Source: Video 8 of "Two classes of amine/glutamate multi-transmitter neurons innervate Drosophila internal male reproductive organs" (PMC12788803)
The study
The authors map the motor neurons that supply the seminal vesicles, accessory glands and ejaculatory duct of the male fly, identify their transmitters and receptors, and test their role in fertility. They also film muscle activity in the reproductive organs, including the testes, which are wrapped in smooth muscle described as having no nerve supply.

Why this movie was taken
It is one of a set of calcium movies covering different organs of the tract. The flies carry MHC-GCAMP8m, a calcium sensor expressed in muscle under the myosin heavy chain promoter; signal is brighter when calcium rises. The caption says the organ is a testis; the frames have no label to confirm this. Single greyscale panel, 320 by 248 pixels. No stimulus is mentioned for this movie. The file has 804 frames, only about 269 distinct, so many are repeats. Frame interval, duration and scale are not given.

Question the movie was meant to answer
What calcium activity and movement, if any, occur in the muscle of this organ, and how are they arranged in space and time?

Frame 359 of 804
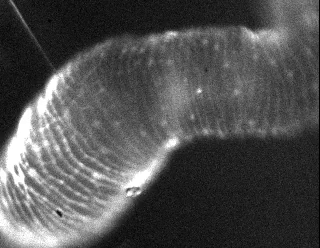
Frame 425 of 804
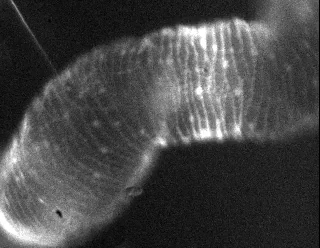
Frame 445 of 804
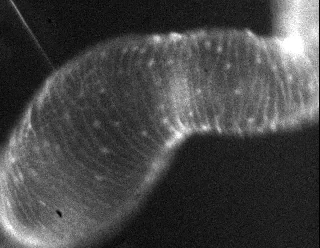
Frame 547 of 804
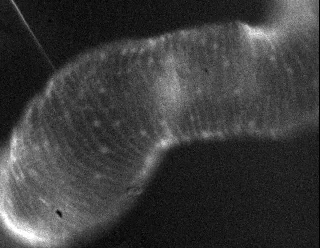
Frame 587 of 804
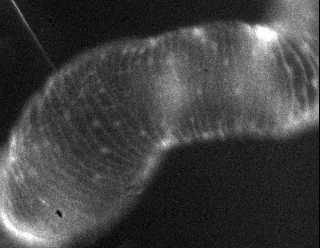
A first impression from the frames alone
The few fibres crossing the border gap appear to belong to the rounded-end group. Seen: near frame 367 and at 711-713, when only the rounded end fires, thin fibres spanning the gap and converging on the inner corner are lit. When only the first segment fires (frames 11, 205, 319, 436, 779), activity ends at the same hoop and the gap stays dark; at frame 595 the gap is still largely dark with both sides lit. Inference: the border may lie between the first-segment edge hoop and these gap fibres, a sharp cell-to-cell boundary rather than just a bare strip. Similar borders could mark developmental compartments or separate nerve fields.

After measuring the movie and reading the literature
Calcium waves stop between two neighbouring muscle hoops
In one fly organ labelled a testis, six of eight calcium events in the muscle wrap stayed on one side of the same line between two neighbouring hoops, and a faint fibre beside that line fired in all four events of the rounded-end side and in none of the four events of the other side alone.

The cell-seam reading needs labelled membranes or junctions and more than one organ; neither is available, so that part is untested. What can be tested is which side the fibre in the apparent gap fires with.

The organ fires eight times: first segment alone four, rounded end alone two, both two. Contraction drags the tissue, so I tracked a bright spot on the hoop at each side of the border and sampled brightness between them. A faint fibre sits about halfway and is visible in four of five rest frames. It fires in four of four rounded-end episodes and in none of four first-segment-only episodes. When the rounded end fires alone, the gap reaches 1.6-2.8 times rest while the first-segment side stays at 0.8-1.0. When the first segment is active alone, its edge hoop brightens sharply but the gap stays at 0.9-1.1. Glare does not hide the fibre, because in double episodes it is seen next to a bright edge hoop. Timing agrees: at frame 205 the edge hoop is lit and the fibre is not; by 209 the fibre rises with the rounded end.

The lower gap is close to ordinary hoop spacing; only the upper part is a fibre-poor lens. So the stop lies between two neighbouring hoops, not at a broad bare strip.

Evidence against a strict barrier must be weighed. In two of six first-segment episodes the rounded end fired one or two distinct frames later. At 205 a distant part of the rounded end lit first, away from the border; at 595 the order is too fast to read. Crossing, a shared trigger and stretch all remain open. The border coincides with a bend, so mechanical load could cause a conditional block. The baseline also wanders by about 20 percent, and fast movement spoils frames near 361 and 707.

There is no independent repeat. Video 7, captioned accessory gland, contains the same recording (correlation 0.996, zero lag). That leaves the organ's identity a little uncertain, although its blunt hooped end matches testes in Figure 7 supplement 1.

The paper calls testis activity weak and seemingly random, and I found no border described. It reports no testis nerves, which disfavours nerve fields. The nearest known work shows adjacent testis myotubes joined by N-cadherin, without activity data; mouse tubules show travelling calcium waves without such a border. What is left as new is a repeated functional line in one organ. Straightening the tube, imaging several testes and labelling innexins and single cells would decide its cause.

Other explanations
1. Conditional block: ordinary coupling that fails at the bend through load, refractoriness or weak junctions, without a true seam (about 0.25). For: the border sits at the bend, and 2 of 6 first-segment episodes are followed by the other side. Against: R/F separation was the same in all 6 one-sided episodes. Needs the tube straightened.
2. Broad bare strip with no muscle, F irrelevant (about 0.05). For: upper dark lens. Against: F visible in 4 of 5 rest frames; near-normal lower spacing.
3. Passive glare, motion or focus (about 0.05). For: saturation and tissue movement, frame 11 and frame 361 artefacts. Against: F is a sharp ridge with dark troughs, and bright first-segment episodes give none.
4. Separate nerve fields (about 0.05). Against: the paper reports no testis nerves. It would revive if the organ were an accessory gland; Video 7 is captioned so and contains this organ. Its blunt, hooped end resembles testes in Figure 7 supplement 1 C, E, so testis is likelier, not proven.

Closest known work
Nearest, opened: PMC5769643. N-cadherin lies at membranes between neighbouring adult fly testis myotubes and is needed for a closed sheath; it gives the anatomical seam but no calcium or functional border.
PMC4725342, opened: testis sheath made of separate small myotubes with about 3 nuclei; no activity data.
PMC7840184, opened: mouse peritubular cells show spontaneous travelling calcium waves in vivo, while local ATP responses stay local in isolated tubules; no fixed two-cell border.
PMC10844222, search abstract only: multiple muscle pacemakers in the mouse anal sphincter.
Norville et al. 2010, cited in the source for nerve-independent duct waves; not opened.
Left as new: calcium activity in one fly testis-labelled organ that respects the same hoop-to-hoop line in 6 of 8 events. Seven searches found no such map.

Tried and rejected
A first profile script failed on a missing frame number and was rerun. Fixed regions were replaced by tracked landmarks because the tissue moves. I first took the club-shaped peristaltic organ in Video 7 for a second accessory gland and possible replicate; its shape, narrow tube and converging ducts fit the ejaculatory duct, so it is no replicate. I suspected the Video 8 organ was an accessory gland from the Video 7 caption; anatomy favours testis without proving it. The idea that double episodes depend on direction of entry was kept only as a lead (2 of 2 against 0 of 4).

